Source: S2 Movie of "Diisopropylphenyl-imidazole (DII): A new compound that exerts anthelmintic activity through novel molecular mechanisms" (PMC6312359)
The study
The authors synthesise imidazole and imidazolium compounds, screen them on the nematode C. elegans as a model for parasitic worms, and test how one of them, diisopropylphenyl-imidazole (DII), acts on adult and immature stages.

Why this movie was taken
Counting live animals two days after placing eggs on drug cannot separate an effect on eggs from an effect on larvae, so isolated eggs were filmed directly. Eggs were obtained by dissolving gravid worms in alkaline hypochlorite, cleaned on sucrose and seeded on NGM agar plates containing 600 µM DII. The strain is not named for this movie; it is presumably wild-type N2. A companion movie shows untreated eggs. The image is a single greyscale transmitted-light view with no fluorescent marker, labels, clock or scale bar. The methods say eggs were video-recorded for 12 h; the frame interval, and whether this file covers the full 12 h, are not stated.

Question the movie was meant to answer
Does DII affect the eggs themselves, judged by whether or not they hatch during the recording?

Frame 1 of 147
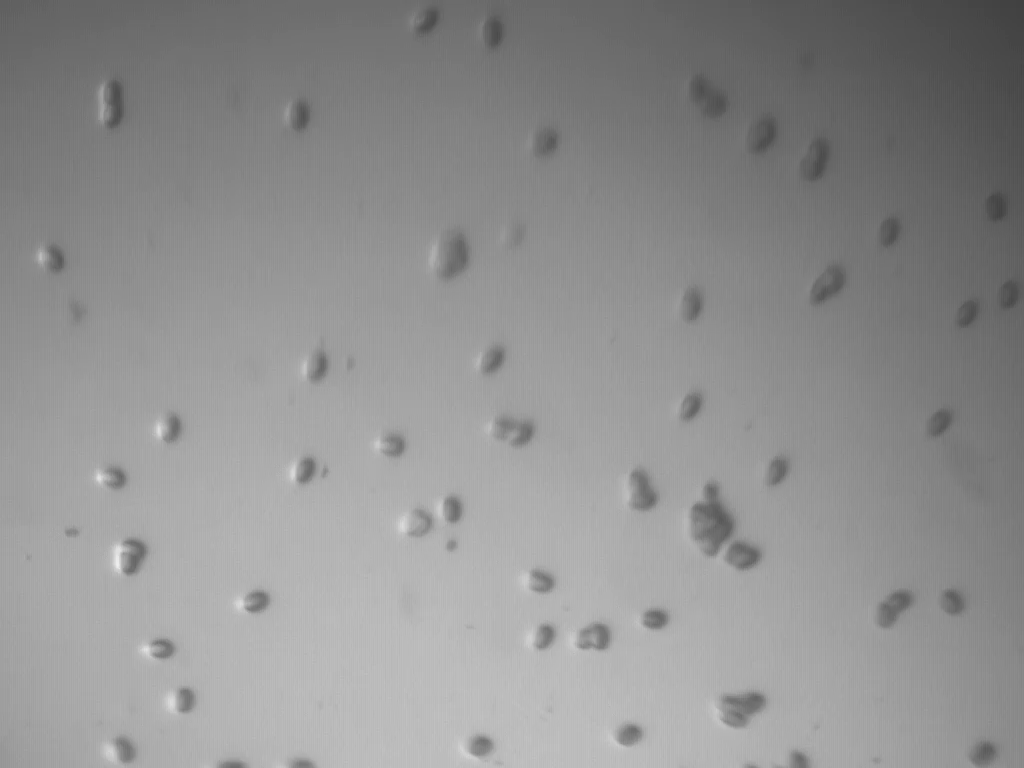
Most oval bodies lying on the drug agar are *C. elegans* eggs, embryos sealed in their own shells. Several dozen lie singly or stuck together in small clumps, and no slender larva is visible among them, although a larva coiled tightly against an egg could pass for a second egg.

Hypochlorite dissolves the mothers and strips the outermost vitelline layer of the shell, but leaves the chitin and inner layers intact; a lipid-rich permeability barrier beneath them keeps out most small molecules (PMC5603424). Inside, the embryo lives on maternal yolk. In normal development it divides, gastrulates, elongates into a folded worm, begins twitching once its body-wall muscle works, and breaks out as an L1 larva roughly 14 to 16 hours after fertilisation at 20–22 °C. Digestion of the outer shell needs a secreted astacin protease, HCH-1 (PMC2824743), and the larva's pushing probably helps.

Bleached mothers typically release embryos of mixed ages, so untreated eggs should hatch at staggered times, and the youngest might not finish within 12 hours. The experiment asks whether DII can act across this shell and stop development or hatching, rather than only killing larvae afterwards.

At this magnification the shading inside the shells comes mostly from refraction, so neither embryonic stage nor viability can be read. A single frame cannot separate a living embryo from an arrested one; movement or emerging larvae will have to.

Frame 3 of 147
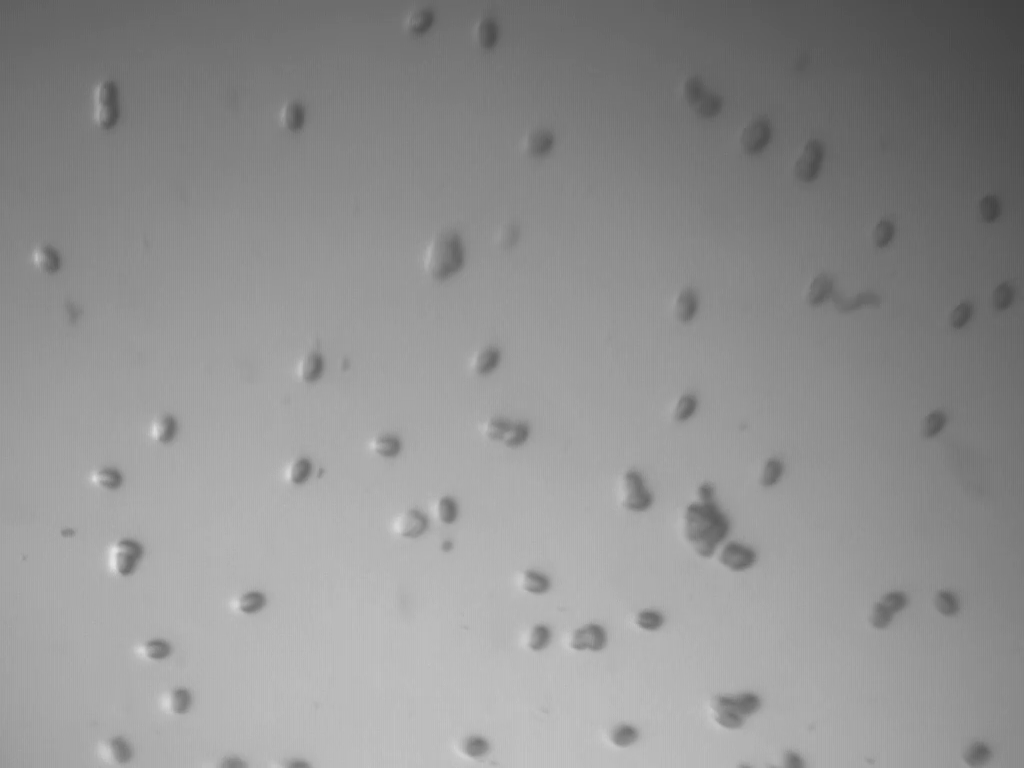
At least one larva is already free on DII agar. Toward the right of the group, what looked like two eggs stuck together first became irregular, with a projection on one side, and is now a single compact egg beside a slender, wavy body the size of an L1 larva. Either one embryo of a pair has hatched, or a larva that had hatched before filming was coiled against the egg and has now uncoiled. The remaining egg is unchanged and no empty shell can be made out, so the two cannot be separated here.

If it hatched now, this embryo must have been already folded and twitching when recording began, so little development remained. Its bends suggest that body-wall muscles can contract on alternate sides, but one posture does not prove normal crawling. A worm-like shape also briefly appeared at the near edge of the field, possibly another larva.

A free, bending larva shows that at least one animal has left its shell alive, but not that it did so on the drug. Whether DII stops embryos remains open, as the other eggs show no clear change.

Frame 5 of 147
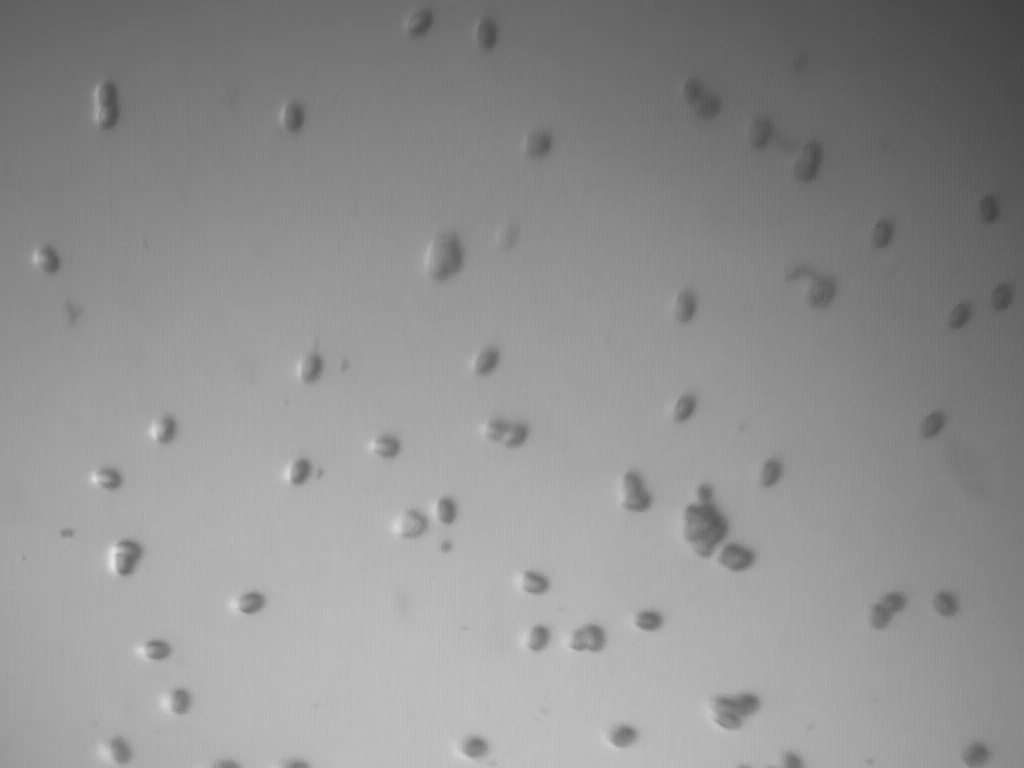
The free larva is alive and moving on the drug agar. It has swung from one side of its neighbouring egg to the other, first curled into a hook and now arched partly across the shell, while the surrounding eggs stay put. Active bending explains this better than drift, so its motor neurons and body-wall muscles work without the shell's protection. It has not gone far from the egg, but with the frame interval unknown this cannot be called slow or impaired crawling.

A second larva probably becomes free nearby. A broad outline, perhaps two bodies lying side by side, first softened along one edge and has now narrowed to a single egg, with a faint slender body reaching toward the next pair. A hatching embryo or a larva that had been coiled on the egg would both leave this picture. If these are hatchings, several embryos were near term at the start; if not, some had already hatched before filming. The remaining eggs look unchanged.

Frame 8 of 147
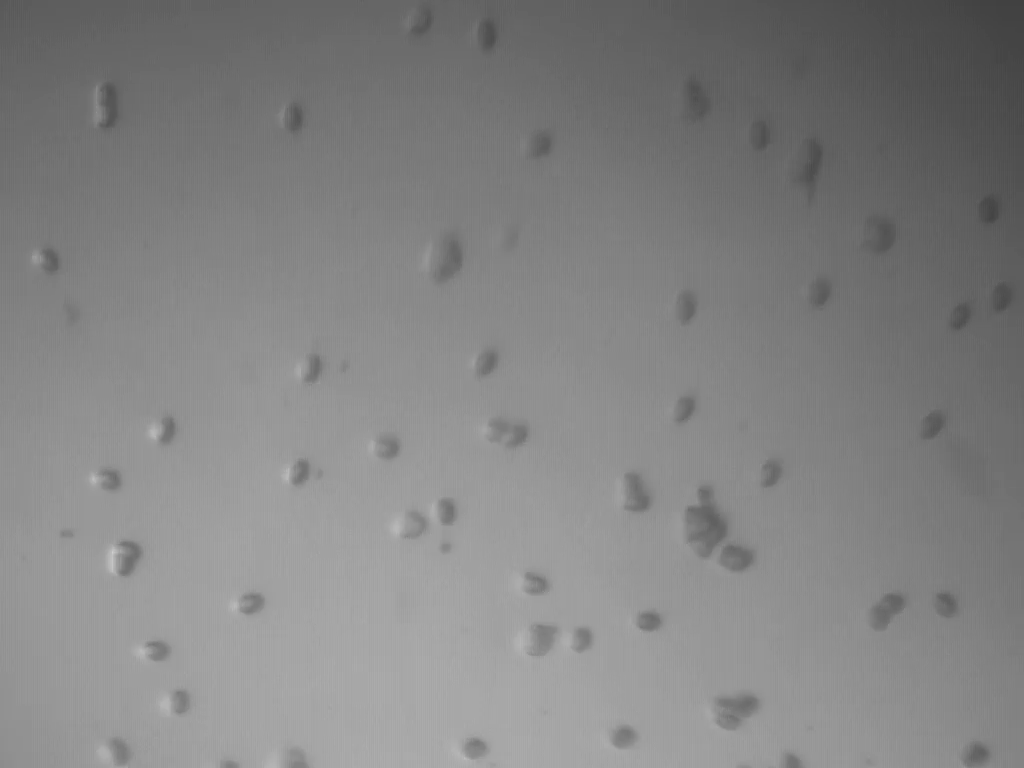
Larvae travel between eggs on DII agar, so their nerves and muscles support real displacement as well as bending. The first larva uncoils from its neighbouring egg, stretches toward the next one, and now lies wrapped around it, making that single egg look broad. A second larva does the same farther down the field: it emerges as a curved body from what looked like a paired egg, leaves one egg behind, and curls around the egg beside it. Higher up, near the other animal that recently came free, a thin body end now projects from a broad egg outline. Water films around the shells probably hold larvae there by capillarity, though touch-guided behaviour is possible.

An egg with a coiled larva can therefore mimic two eggs, and a "pair" becoming single is as likely to be a larva leaving as a hatching. Some animals had probably hatched before filming. Most single eggs remain unchanged, so DII's effect on them is still open.

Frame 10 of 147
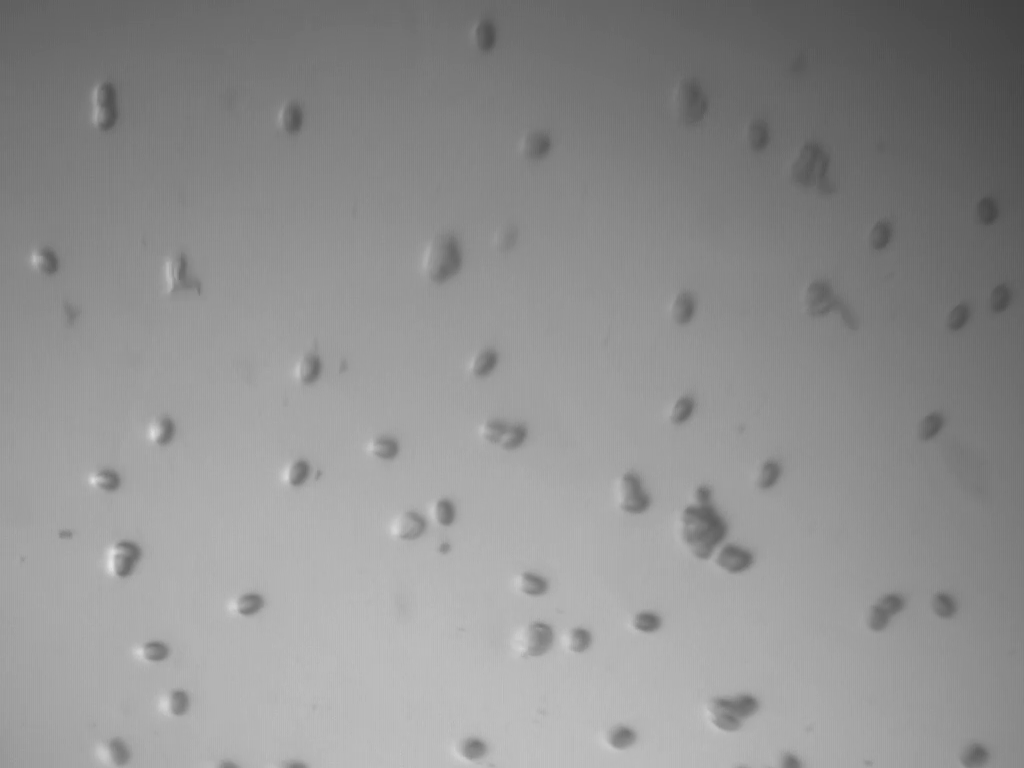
More larvae are active on the drug agar, and one more embryo may have hatched. At the far edge of the field an egg-like oval opens into a curve, gives way to a slender larva with several bends, and then the site is empty. Hatching fits, but with no shell visible, a tightly coiled larva opening up would look the same. A larva then appears folded in open agar on the left; it could be this animal, the one seen at the near edge, or a newcomer.

The egg around which the first larva had wrapped is left intact, confirming that broad outlines can be an egg plus a larva. A larva, probably the same one, is now back at the egg beside which it was first seen, and its free end swings from one side to the other. Two larvae higher up also stretch or fold beside their eggs. Repeated bends along the body suggest that motor circuits still coordinate opposing muscles, so DII has not yet paralysed these animals.

Most single eggs keep their outlines, which may mean younger embryos, slower development or arrest.

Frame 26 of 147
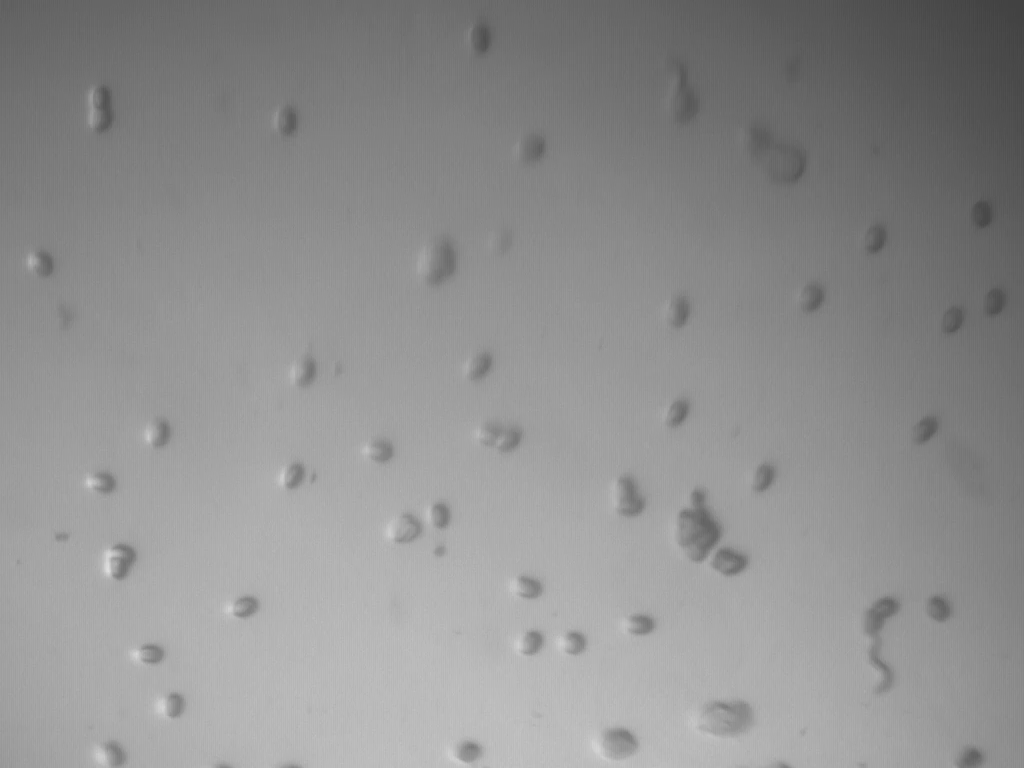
Larvae already free are dispersing on the DII agar, while most embryos stay enclosed. The animals beside the left-hand egg, the egg in the upper right and the broad outline low in the centre have gone. The last two sites each keep one intact egg, so those exits were departures, not hatchings.

Other larvae crossed open agar in regular waves, and one now trails from an egg pair at the lower right in a clean S-shape. Alternating dorsal and ventral muscle contraction therefore still works after continued exposure. Larvae also keep collecting at eggs: a single egg at the near edge has become broad, and a neighbouring clump is now a rippled oval, probably larvae curled under a shared water film.

One hatching is possible farther up on the right, where an egg-sized form gave way to a wavy body and then a smooth disc lying against the next egg, but a larva uncoiling and recoiling would look the same. Nearly all of the single eggs that can be followed look unchanged, which fits arrest or slower, younger embryos.

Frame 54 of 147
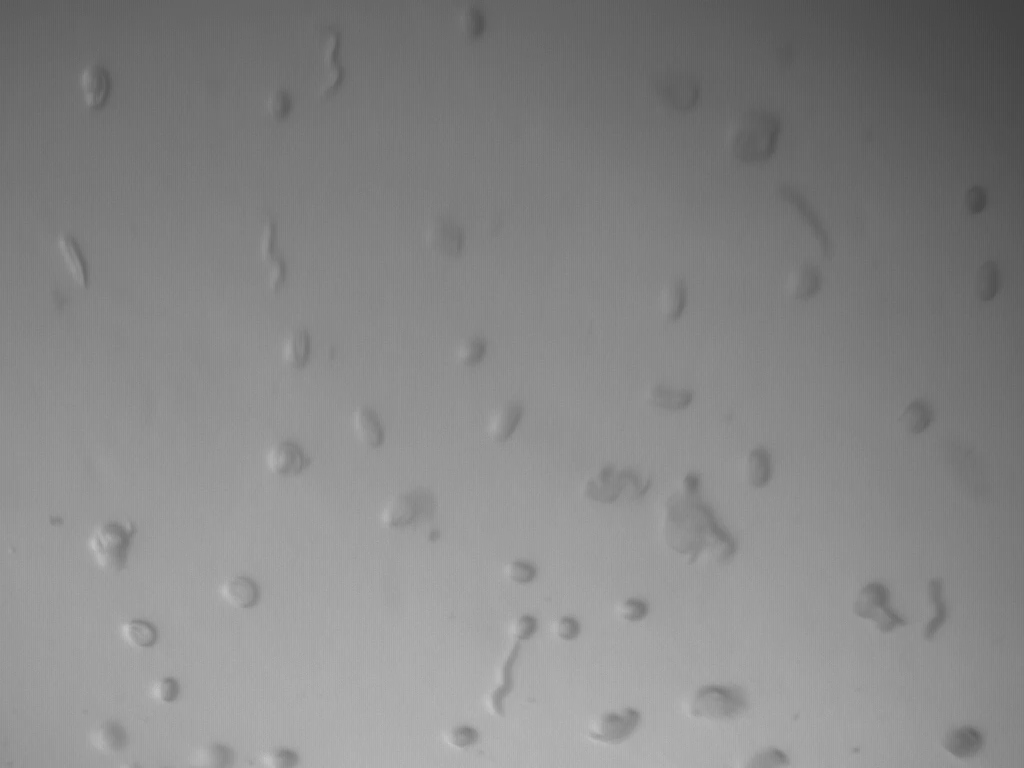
Many embryos have now completed development and hatched on DII agar. At three sites on the left a slender, bent larva unfolds exactly where a compact egg lay and then leaves bare agar. Eggs near the top centre, in the upper right and at the lower right are lost too, the last with a wavy larva in its place. Visiting larvae cannot explain so many losses. Of about 29 single eggs that can be followed, roughly 13 still look compact.

Other eggs do not vanish but change in place. Two at the lower left become broader, clear-centred outlines with fine folds inside, which suggests a larva folded in its shell or under a water film, or a shell being emptied.

The unchanged eggs of earlier frames were therefore mostly younger or slower rather than arrested. Free larvae still bend and travel, so prolonged exposure has not paralysed them all. At the far left, however, an animal that was bending beside an emptied site has settled into a narrow, still body longer than an egg, so it is a folded larva, resting, held by water or affected by DII. Similar bodies lie at other egg sites. Some compact eggs remain, so hatching is incomplete.

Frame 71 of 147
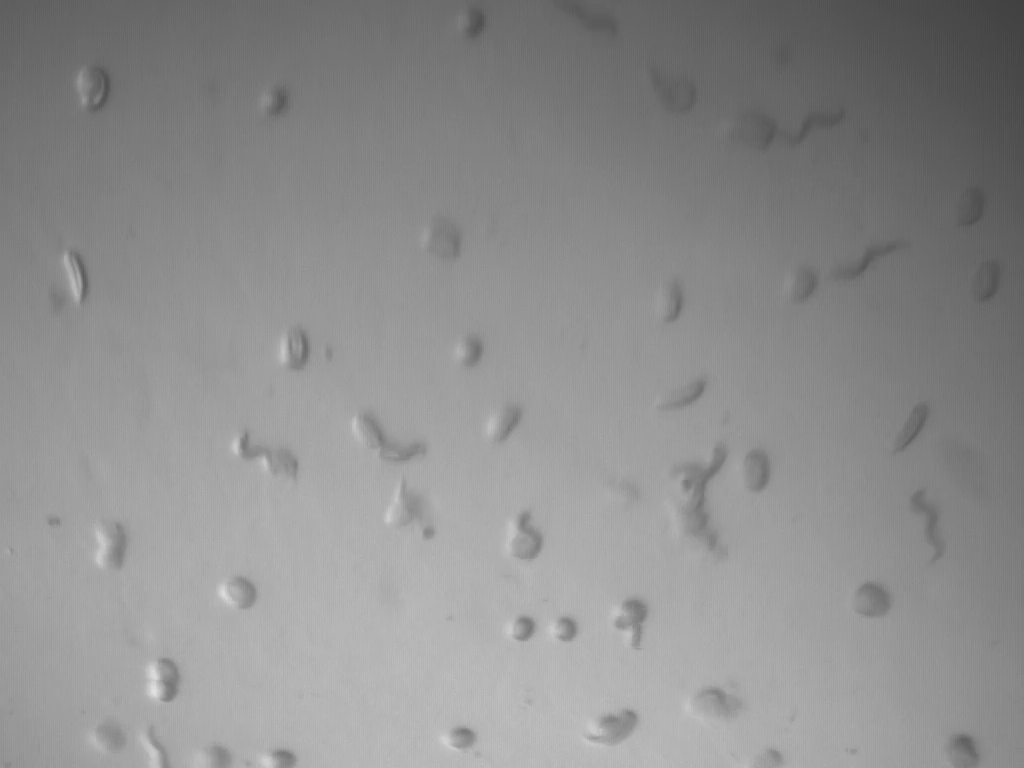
Free larvae keep roaming the DII agar in regular waves, and they seem to be moving eggs or shells as they go. Near the lower left, a larva repeatedly engages a lone, clear-centred outline, which loses its inner folds and then disappears as an extra body of its size appears against the neighbouring egg. A compact body in the lower centre also ends up displaced after a larva has writhed there. A shared water film probably makes the shell stick to a crawling animal, so a lost outline can be a relocation as well as a hatching.

At the far right, a former egg has become a longer, narrow body that stays in place while larvae come and go. It now exceeds the length of a shell, so like the still body at the far left it is more likely a folded larva, resting, trapped or weakened by DII, than a late embryo. A similar body right of centre has changed from a broad folded form to a curved, tapering one, so that larva still moves.

Hatching probably continues, as roughly nine single eggs now keep their original compact look. Active larvae show that paralysis is not general.

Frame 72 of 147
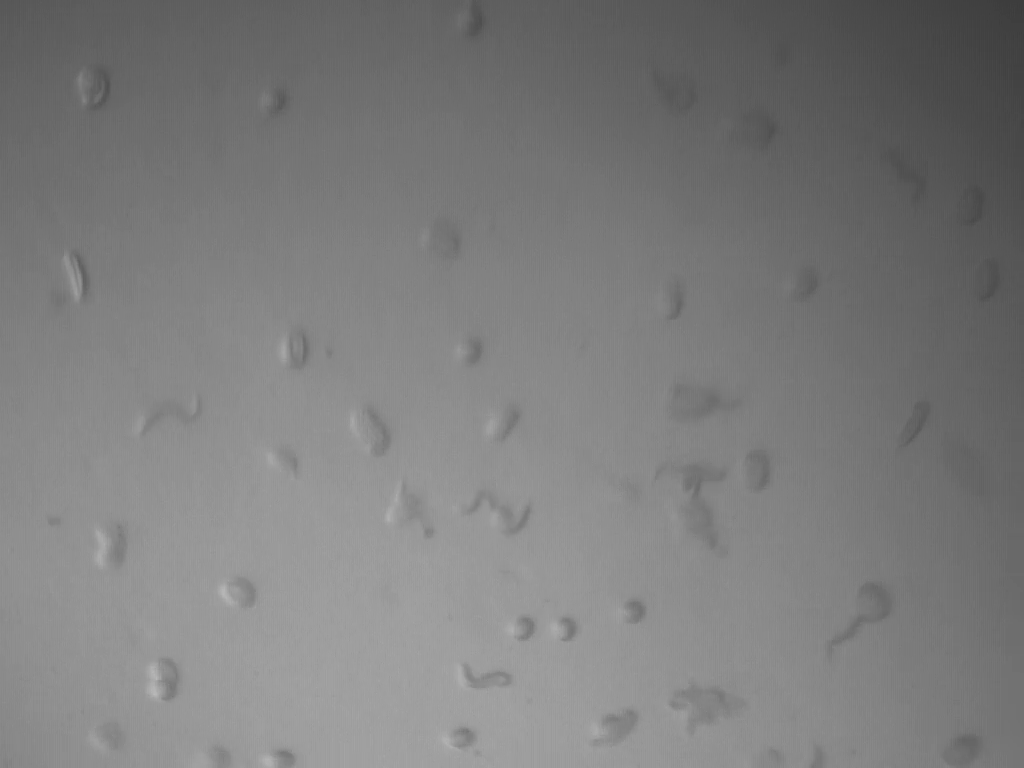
Larvae on the DII agar are still swapping eggs, and the narrow body right of centre is again active. It has given way to a broad, blurred form with a thin end projecting, as a folded larva opening within its water film would look; a visitor arriving could also contribute. The bodies at the far left and far right stay put, so stillness at one egg site does not predict stillness at another.

In the lower centre, the body with a larva curled on it has become a wavy larva, with perhaps something compact held in its bend, and nothing remains behind. Carrying fits, though hatching or simple uncoiling could look the same. Nearby, a larva leaves a compact egg intact, while another now trails from the egg at the lower right. Several single eggs are unchanged over this short step, so whether they are slow or arrested remains open.

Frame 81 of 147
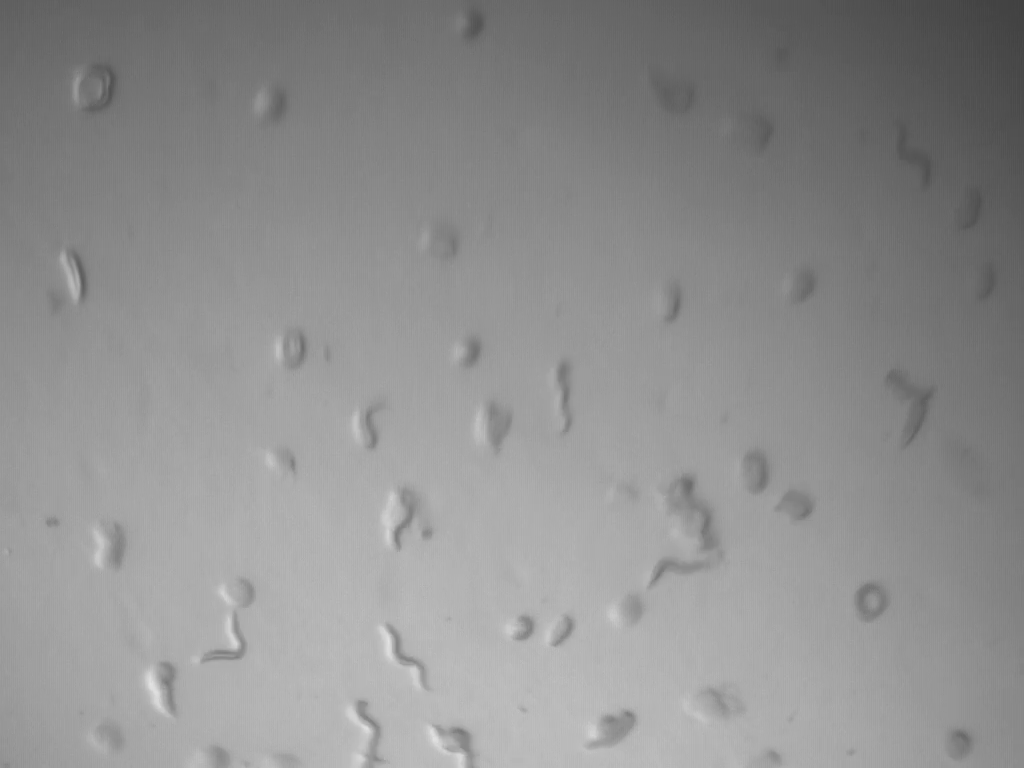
Embryos are still leaving their shells, and the larvae remain vigorously motile on the DII agar. In the lower-centre group, one compact egg turns abruptly into a pale, smooth outline that stays in place, and another gives way to a short bent body with no egg beside it. Both changes fit hatching, the first leaving a shell behind, although visitors had touched the group.

Just left of centre, a narrow folded body is visited by a larva, then bends into a hook and an S-shape, so it is a live larva. The blurred animal right of centre slims and departs, leaving bare agar, so its earlier stillness was not lasting paralysis.

At the lower right, successive larvae engage and leave the egg site, where a stationary ring with a clear centre now remains. This may be an emptied shell, but a tightly coiled larva could look similar.

The narrow bodies at the far left and far right keep their positions, the latter despite visits. About five single eggs keep their original compact look, leaving delay or arrest only for those.

